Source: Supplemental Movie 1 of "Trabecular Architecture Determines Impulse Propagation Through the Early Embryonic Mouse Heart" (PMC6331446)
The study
The authors ask how the electrical impulse travels through the ventricles of embryonic mouse hearts (embryonic days 9.5 to 14.5). They compare computer simulations on 3D reconstructions of the trabecular network with activation maps recorded optically from isolated hearts.

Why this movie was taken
It is an optical mapping recording of an embryonic day 14.5 heart, seen from the posterior aspect. According to the methods, mapped hearts were wild type (C57/Bl6), isolated and stained with the voltage-sensitive dye di-4-ANEPPS, which reports changes in membrane voltage. There is one panel: a grey image of the heart, with coloured pixels overlaid in some frames. The coloured pixels presumably mark electrical activation; the exact meaning of each colour is not stated. The recording concerns the interventricular septum and the left ventricle, but nothing is labelled in the frames. Frame interval, playback speed and scale are not given, and it is not stated whether the beat is spontaneous or paced.

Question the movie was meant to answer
Where and when does electrical activation appear in the imaged part of the heart, and how does it spread?

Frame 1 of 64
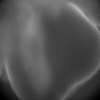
The ventricles of this E14.5 heart look electrically at rest, or at least below the threshold used for marking activation: no overlay covers the ventricular muscle. One tiny marked spot at the basal edge could be atrial or atrioventricular activity, but it is too small to distinguish from noise.

The imaged tissue narrows toward the apex. A brighter band runs from base to apex between two darker regions, probably the septal region with a ventricle on either side; the brightness is resting dye fluorescence plus tissue geometry, not excitation. Which ventricle is the left is not yet certain.

In a normal beat, the impulse starts in the sinus node, crosses the atria, slows at the atrioventricular junction and then enters the ventricles. From other work, cardiomyocytes pass it on as sodium current depolarises each cell and gap junctions carry current to the next. By this stage septation is nearly complete, and the His bundle, bundle branches and connexin40-rich trabeculae conduct faster than the compact wall, serving as the forerunner of the Purkinje network.

Di-4-ANEPPS sits in the cell membranes and reports their depolarisation. The experiment asks whether the ventricles are first excited at the base, along the septum or near the apex, and which way the wave then spreads.

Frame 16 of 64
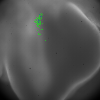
Cells at the basal end of the presumed septal band are now probably depolarising, along the edge that faces the larger dark region. The marked patch starts at frame 13 as a few points nearest the base, then grows and lengthens toward the apex over the next three frames, densest at its basal end and breaking into separate spots apically. Both flanking regions and the apex remain unmarked. This fits an impulse moving from the base down the septal edge, although the apical spots are few.

A likely source is the atrioventricular junction or the His bundle below it; connexin40-rich bundle cells would carry current down the septum faster than into the adjoining wall. Alternatively, the impulse could enter across the posterior atrioventricular junction, since residual muscular connections can persist at this age, or the patch could be a surface breakthrough from deeper muscle. The scattered spots may be weak signals near threshold rather than separate excitation sites.

The tiny basal spot seen earlier is gone, so it tells us little about conduction.

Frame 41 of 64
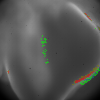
The impulse seems to pause before the septum responds again. The basal patch lengthens slightly at frame 17, clears by 19, and the septal edge then stays blank until 37, when a few points return farther toward the apex and slowly lengthen apically up to now. A silence of about 18 frames is hard to reconcile with fast conduction in a bundle branch; if both marks belong to one beat, the first patch is more probably slow atrioventricular junction tissue, and the pause part of the atrioventricular delay. The frames cannot prove that link.

The outer wall of the larger ventricle is marked at 35–36, just before the septum. At first it carries only the septal type of marking. From 39–40 the opposite marking joins it near the apex, and two bands now run in parallel on either side of the bright wall margin; nearer the base, the opposite marking replaces the first. A wall shifting sideways would raise fluorescence on one side and lower it on the other, whereas a passing wave need not produce such a pair. Movement is an inference, because the heart picture beneath the overlay is a single still image. It could come from ventricular muscle excited earlier, from atrial contraction pulling on the heart, or from a previous beat.

The smaller ventricle's margin shows only a few points of the opposite marking. The septal strip also follows a brightness boundary that motion could light up, so its electrical origin is not yet secure.

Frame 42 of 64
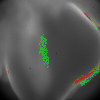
The septal edge strengthens its response almost simultaneously along its length: the scattered spots merge into a nearly continuous strip, which widens slightly but gains little length toward base or apex. No clear front travels through it in this step. Either conduction along the septum is too fast for this frame interval, as connexin40-rich bundle-branch cells might allow, or this whole edge is moving together. The adjoining ventricular muscle remains unmarked, so the frames show no impulse spreading from septum to free wall.

The outer wall of the larger ventricle strengthens the case for motion. Its paired bands persist near the apex. Nearer the base, where the opposite marking had largely replaced the septal type, a few points of the septal type return on the inner side, giving a sparse pair with the order reversed across the bright margin. That reversal fits the ventricle shifting or deforming partly along its base-apex axis, rather than both walls moving evenly inward. Contraction somewhere in the heart probably drives this, so the growing septal strip cannot safely be timed as new depolarisation.

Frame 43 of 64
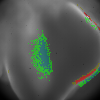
Septal cardiomyocytes now appear to be depolarising as a growing group. In one frame the narrow strip becomes a broad patch, spreading mainly across the presumed septal band, somewhat toward the apex and least into the larger ventricle. A second overlay level fills the site of the original strip, so the cells marked first probably have the largest signal, with later or weaker ones around them.

This corrects my last note, which leaned too far toward motion: the patch fills broad tissue beyond the brightness boundary and has no oppositely marked partner, while the paired bands on the outer wall change far less.

The pattern fits an impulse emerging along the septal edge, perhaps from a bundle branch, and passing through gap junctions into neighbouring muscle. However, a strengthening signal blurred by scattered light would also widen the patch as more pixels cross threshold, so its growth is not yet a conduction speed. The interior of both flanking ventricles remains unmarked.

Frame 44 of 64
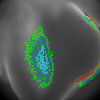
The depolarisation of the septal muscle is deepening and widening at once. Tissue at the lower overlay level one frame ago has mostly moved up to the next, a stronger core has appeared inside it, and newly marked muscle rims the patch. If the levels are signal amplitude, this is the optical upstroke in progress: cells firing at slightly different moments and depths sum into a graded rise.

The core lies mid-septum, and the patch extends toward both base and apex. That weakens my reading of an impulse simply descending from the base, and favours breakthrough partway along the septum, perhaps from a bundle branch.

Sideways growth is strongest across the septal band and barely reaches the larger ventricle. Light scatter alone should spread more evenly, so real spread probably contributes. The stalled edge could reflect slower coupling into that wall, or weaker dye signal there. The outer-wall bands change much less, still consistent with motion.

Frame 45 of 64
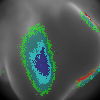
The septal cardiomyocytes are still in their upstroke: the signal climbs faster than the active area grows. The few strongest points of the last frame have become a broad core with spots of a still higher level inside it, while the patch's outer limit advances only modestly. If the levels are amplitude, the first-activated muscle has not reached its plateau, so this looks less like a sharp front leaving fully depolarised cells behind than like many cells and depths firing in close succession.

The core enlarges mainly toward the apex and across the septum, supporting mid-septal breakthrough with spread both ways, favouring the apex. Levels remain tightly packed beside the larger ventricle, whose border advances slightly. That steep edge could mark poor coupling or a tissue boundary.

My earlier argument against scatter was too strong, because an obliquely buried source could also brighten the surface unevenly. The outer-wall bands change little and remain more consistent with motion.

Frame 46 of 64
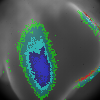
The mid-septal muscle is still depolarising, but its upstroke may be starting to slow. The few highest-level spots of the last frame have merged into a broad core, and for the first time in several frames no new level appears inside it. If the levels are amplitude, these cells may be nearing peak depolarisation, where sodium current inactivates and calcium current sustains the plateau. A coarse or capped scale would look the same.

Around this core, the strong signal advances across the septum toward the smaller ventricle and toward the apex. Basal septal muscle also rises, but stays at lower levels. This supports mid-septal breakthrough, perhaps from a bundle branch, with the basal septum lagging or giving less signal. The border with the larger ventricle moves little and its interior remains unmarked.

A few spots now dot the smaller ventricle's outer margin, too sparse to call activation. The larger ventricle's paired bands shift only slightly, still fitting motion.

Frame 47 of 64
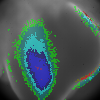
The mid-septal muscle is close to the peak of its response, as I suggested last time: only a few points of a further level appear inside the core. Their marking differs from either side of the outer-wall pairs, and the levels nest in one consistent order from rim to core, so they can be read as a graded signal.

The patch is no longer rising everywhere. Along the border with the larger ventricle, in the basal half of the septum where the early strip lay, more cells now lose signal than gain it. The smaller-ventricle flank is still rising strongly, and so is the apical septum. The earliest muscle is thus turning over while muscle farther across the septum is still in its upstroke, as expected of an impulse crossing the septum.

Intermediate signal also climbs further into the basal septum. That muscle follows the mid-septum, so activity spreads toward base as well as apex from the first strip, although the basal signal is weak. The faint rim frays outward on both flanks, overlapping the septal side of the smaller ventricle, but the larger ventricle's interior stays unmarked.

Spots along the smaller ventricle's outer margin now join into a short strip. It is separate from the septal patch and hugs a bright edge, so it could be independent activation or early wall motion.

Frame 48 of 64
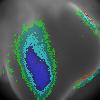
The septal response as a whole has crested, and its decline now spreads along the side facing the larger ventricle. There the strong core retreats, most clearly toward the base, while on the smaller-ventricle side signal still strengthens and reaches slightly farther basally. The few top-level points nearly vanish.

The fading flank adjoins the edge where the septal strip first appeared, so the earliest muscle is the first to decline as activity shifts across the septum. The smaller-ventricle flank rose later yet has reached higher levels than the border, so its delay is not simply a weak signal crossing threshold late. If the levels are amplitude, the decline would be early repolarisation, as potassium currents outweigh calcium entry. A ventricular action potential should hold a plateau, however, so the overlay may instead report the rate of voltage change, fading once each upstroke passes. Contraction could also distort the signal.

The outer limit barely changes and the larger ventricle's interior stays essentially unmarked, so no wave visibly enters it. The outer-wall signals of both ventricles change little, still compatible with motion.

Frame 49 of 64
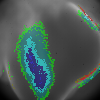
The septal response is now falling across its whole width: the strongest level, which filled the core one frame ago, survives only as scattered points. The loss is furthest advanced on the basal side facing the larger ventricle, leaving the strongest remaining signal in an oblique strip from the smaller-ventricle side toward the apex. The outer limit draws in only slightly, so the response loses strength faster than area.

No new muscle is recruited beyond the smaller-ventricle flank, so the spread has ended there. The flank nevertheless reached its maximum one to two frames after the opposite border, and the remaining core has moved toward it, which supports activity having crossed the septum. Decline begins where the response began. A fall this soon after the rise, with no evident plateau, fits a display of upstroke rate better than one of membrane voltage, although early repolarisation or contraction remains possible.

The smaller ventricle's outer margin now carries oppositely marked spots beside its fading strip, favouring wall motion there over separate activation. The larger ventricle's interior remains unmarked.

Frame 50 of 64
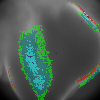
The septal response keeps fading across its whole width, with muscle dropping by about one level in a single frame. The second-strongest level, which formed the core, is reduced to a few points, and the next level survives only as a broken oblique strip from the smaller-ventricle side toward the apex. The basal flank facing the larger ventricle has sunk to the weakest level, so it still leads the decline. The outer limit draws in, and no new muscle is recruited around it.

All the septal muscle is now declining, but not in unison: the border where the response began is one to two frames ahead of the smaller-ventricle side, about the same lead it had in the rise. If the levels are amplitude, cells would be repolarising in the order in which they were activated, soon after depolarising and without a visible plateau. A display of upstroke rate still fits better, because each cell's signal would then last only as long as its upstroke, though contraction could shorten the apparent signal.

Along the smaller ventricle's outer margin, the marking opposite to the septal signal strengthens, and the larger ventricle's basal pair extends slightly. Wall motion thus appears to grow as the septal response wanes, as expected if contraction lags excitation.

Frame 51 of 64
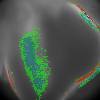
The septal muscle is losing its response in a clear order, from the larger-ventricle border toward the smaller ventricle. The basal flank facing the larger ventricle, close to where the first strip appeared, has mostly dropped below threshold and broken into scattered points. The brightest level of the last frame is gone, and the next survives as a strip along the smaller-ventricle side with an island near the apex.

First on, first off would fit repolarisation following activation order, or upstrokes finishing earlier there if the display reports rate of voltage change. The weaker signal along the very edge of this flank would also be uncovered early in a uniform fall, but that alone would not explain why this side also peaked earlier.

The smaller ventricle's outer-margin spots join into a continuous line of opposite sign, probably growing wall motion. The opposite line on the larger ventricle lengthens too, toward the base and near the apex, so the walls of both ventricles appear to be shifting while the septum fades. The larger ventricle's interior remains unmarked.

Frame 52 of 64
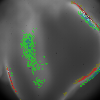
The septal muscle's response is nearly over: most of the patch drops below threshold in one frame, leaving a broken strip on the smaller-ventricle side, a few points of the next level near its basal end, and a separate apical remnant. Both remnants lie where signal was strongest one frame ago, so the gap between them is probably uneven fading, not a second excitation site. The abrupt loss of area need not mean faster recovery, since most of this muscle was already at the lowest level.

The flank facing the larger ventricle, near the first strip, is almost clear, which still fits first on, first off. The response has fallen over about as many frames as it took to rise. A ventricular action potential normally repolarises more slowly than it depolarises, so this near symmetry favours a display of upstroke rate, although filtering could also produce it.

The smaller ventricle's outer margin now shows a sparse opposite pair, strengthening the case for wall motion. No wave appears in the larger ventricle's interior.

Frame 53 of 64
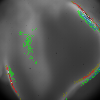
The septal muscle has almost finished its response: a thin, broken strip at the lowest level remains on the smaller-ventricle side, running from the basal to the mid-septum. The apical remnant vanished without spreading, which supports uneven fading rather than a second excitation site. The last muscle to clear is the basal side farthest from the first strip, where signal also rose late, so first on, first off still fits. A few new spots at its basal flank are too sparse to call activation.

Meanwhile, in the smaller ventricle, the sparse marks just inside the outer margin have grown into a small wedge reaching into the wall, with the same marking as low-level septal signal. My last note read this pair as motion; that remains likely, because the opposite line still runs beside it, but local depolarisation of the free wall is now harder to exclude. No marked path links it to the septum.

The larger ventricle's paired bands strengthen slightly near the base and weaken near the apex, as uneven wall deformation could produce. Its interior remains unmarked.

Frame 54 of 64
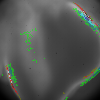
The smaller ventricle's outer wall is probably now moving with contraction as the septal response dies away. The wedge just inside its margin has become a long band with a stronger level in its core, but it grows along the wall rather than inward, and the opposite line still flanks it. That weakens the local depolarisation I left open last time; a wave spreading through the free wall should also widen into the interior.

Uneven wall motion also fits the larger ventricle. Its basal inner band strengthens and extends toward the base, while near the apex the outer band strengthens as its inner partner fades. Deformation or a shift of the whole heart could produce this; the unequal changes within each pair suggest motion may not explain everything.

The septal muscle is down to scattered threshold-level points, densest toward the base. If these pairs are motion, their growth after the septal peak fits mechanical activity lagging excitation through calcium release. No wave is visible in the larger ventricle's interior.

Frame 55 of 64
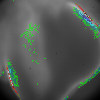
The free walls of both ventricles are probably still deforming with contraction, and the smaller ventricle changes most. Its inner band strengthens, lengthens toward the base and now widens into the wall, while the opposite line along its margin hardly changes. Last time I used the lack of inward growth against local depolarisation, and that argument is now weaker. Motion can still explain the mismatch, because the same displacement would affect a steep outer margin and a shallower inner brightness gradient differently. A true voltage signal could be added on top, but no marked path reaches this wall from the septum.

The larger ventricle's inner basal band also strengthens and broadens modestly, whereas near the apex the inner marking almost disappears and its outer partner persists. Such regional differences suit uneven deformation or a shift of the heart.

The septum has stopped clearing: lowest-level points multiply on its basal part. They could reflect late basal activity or tissue movement, but remain too sparse to call a second activation.

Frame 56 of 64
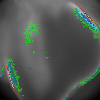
The free walls of both ventricles probably continue to deform with contraction. In the smaller ventricle, the stronger level fills in along the inner band and a point of a higher level appears. The band lengthens a little at both ends but hardly deepens, and the opposite line along its margin persists, so last frame's inward growth has not become a wave crossing the interior. The larger ventricle's basal inner band gains strength within nearly the same outline, and its apical outer band extends toward the apex, as continued wall motion could produce.

The basal septum makes a renewed response more plausible than I allowed last time: its scattered points draw into a denser cluster with a few at the next level, while most mid-septal and apical points disappear. This could be late basal depolarisation, but because it grows alongside the wall signals, tissue shift remains a strong alternative. No marked path connects it to either free wall.

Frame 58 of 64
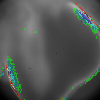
The basal septum's late response has died away without recruiting any neighbouring muscle: its cluster thins from the apical side, loses its few stronger points and shrinks to three isolated spots. I gave this renewed response too much weight last time, because something so brief, weak and stationary is not a second wave. It also fades while the wall signals persist, so simple whole-heart movement explains it less well; a small late depolarisation or local septal movement remains possible. An unmarked septum need not be repolarised, since a display of upstroke rate would also be blank during the plateau.

Contraction probably still holds the free walls displaced. In the smaller ventricle, the stronger level extends apically within a barely changed outline. The larger ventricle's basal band keeps a strong core but draws back from the interior, while its apical outer band thins. These opposing changes suit uneven deformation, and no activation front crosses either ventricle's interior.

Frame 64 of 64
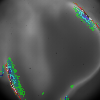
The septal muscle completes its response and stays electrically quiet in this display: its last spots vanish within two frames, and no second activation follows. That supports my reading of the late basal cluster as minor, though a blank septum could still mean plateau rather than rest.

The free walls behave separately. The smaller ventricle's inner band weakens until about frame 61, then regrows beyond its size at the start of this interval, while its opposite partner shrinks. The larger ventricle's basal band also weakens and regrows, but only partly, and its apical outer band disappears. A small pair at the apical end of that wall gains its opposite marking and loses it again. I said contraction holds the walls displaced, but this ebb and regrowth suggests they keep moving, perhaps relaxing unevenly or shifting with the whole heart. Without a preceding septal response, a new beat is not evident; the few new apical spots are too sparse to count.

Overall, the clearest activation is septal. It begins along the edge facing the larger ventricle and crosses the septum toward the smaller ventricle, with some spread toward the apex, consistent with breakthrough from a bundle branch. Its faint rim overlapped the septal side of the smaller ventricle, but no separate front crossed either interior, so the route to the free walls remains unresolved.

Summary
Connected cardiomyocytes carry the ventricular impulse: each depolarising cell drives its neighbours through gap junctions, and calcium entry then triggers contraction. Times are frame numbers, because the interval is unknown. At frame 1 the ventricular muscle was unmarked. A narrow basal patch appeared at 13, lengthened toward the apex and cleared by 19. After about 18 blank frames the septal edge beside the larger ventricle was marked from 37, and the response broadened at 43–44. It strengthened until about 47, extending toward apex, base and smaller ventricle. Decline began at 47–48 beside the larger ventricle; by 49 the strongest signal lay obliquely toward the smaller ventricle and apex, and by 53 only a broken strip remained. The septum was blank from 60. The rapid, symmetric rise and fall, about six frames wide at half height and without a plateau, suggests a display of upstroke rate rather than voltage, though filtering could mimic this. Paired signals along both free walls, probably contraction or whole-heart movement, outlasted the septal response. The heart picture under the overlay is one still image, so this movement is inferred.

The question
The movie answers this partly. Frames 42–49 show the clearest activation. It starts at the septal edge beside the larger ventricle, in the basal to middle septum, and crosses toward the smaller ventricle in about two frames; along the starting edge it reaches the apical septum about two frames late. The far side rises later although its signal becomes stronger, and it also peaks and fades later, so this order is not just a weak signal crossing threshold late. The rim overlaps the septal side of the smaller ventricle by 47. In an unmirrored posterior view, base upward, the smaller ventricle would be the left one, suggesting septum-to-left-ventricle spread. The movie does not establish a source in the bundle branch, conduction speed or continuous free-wall activation. In late-fetal (E18.5) mouse hearts, spontaneous activation breaks through at two surface sites matching the ends of the left and right bundle branches [PMC11491540]; that makes a bundle-branch source plausible here but does not show it.

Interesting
1. The septum responds in order from the larger-ventricle edge to the smaller ventricle, in rise, peak and fall alike. This is best explained by conduction across the septum, or by sources at different depths firing in turn; one stationary source blurred by scatter would not give such delays. Confidence in the order is high, in the path moderate. Raw pixel traces and maps of upstroke time, with contraction blocked, would test it.

2. The basal patch at 13–18 precedes the septal response by far longer than the septum takes to be crossed. It may be slow atrioventricular junction tissue, with the silence as part of the atrioventricular delay, or an unrelated weak signal. Confidence is low. A simultaneous atrial recording and several consecutive beats would decide.

3. The response hardly crosses into the larger ventricle. Weak coupling, a tissue boundary or weaker optical signal could hold it there, or that ventricle could be activated at another time. Its outer wall is marked from 35–36, just before the septal edge, whereas the smaller ventricle shows only a few opposite points at 40–43 and a strip from about 46. The larger ventricle may have been excited earlier, or the heart may have been moving from atrial contraction or a previous beat. Confidence in the border is high, in its cause low. Connexin40/43 staining, pacing from each side, and dual voltage–calcium mapping with motion tracking, then with blebbistatin, could separate these.

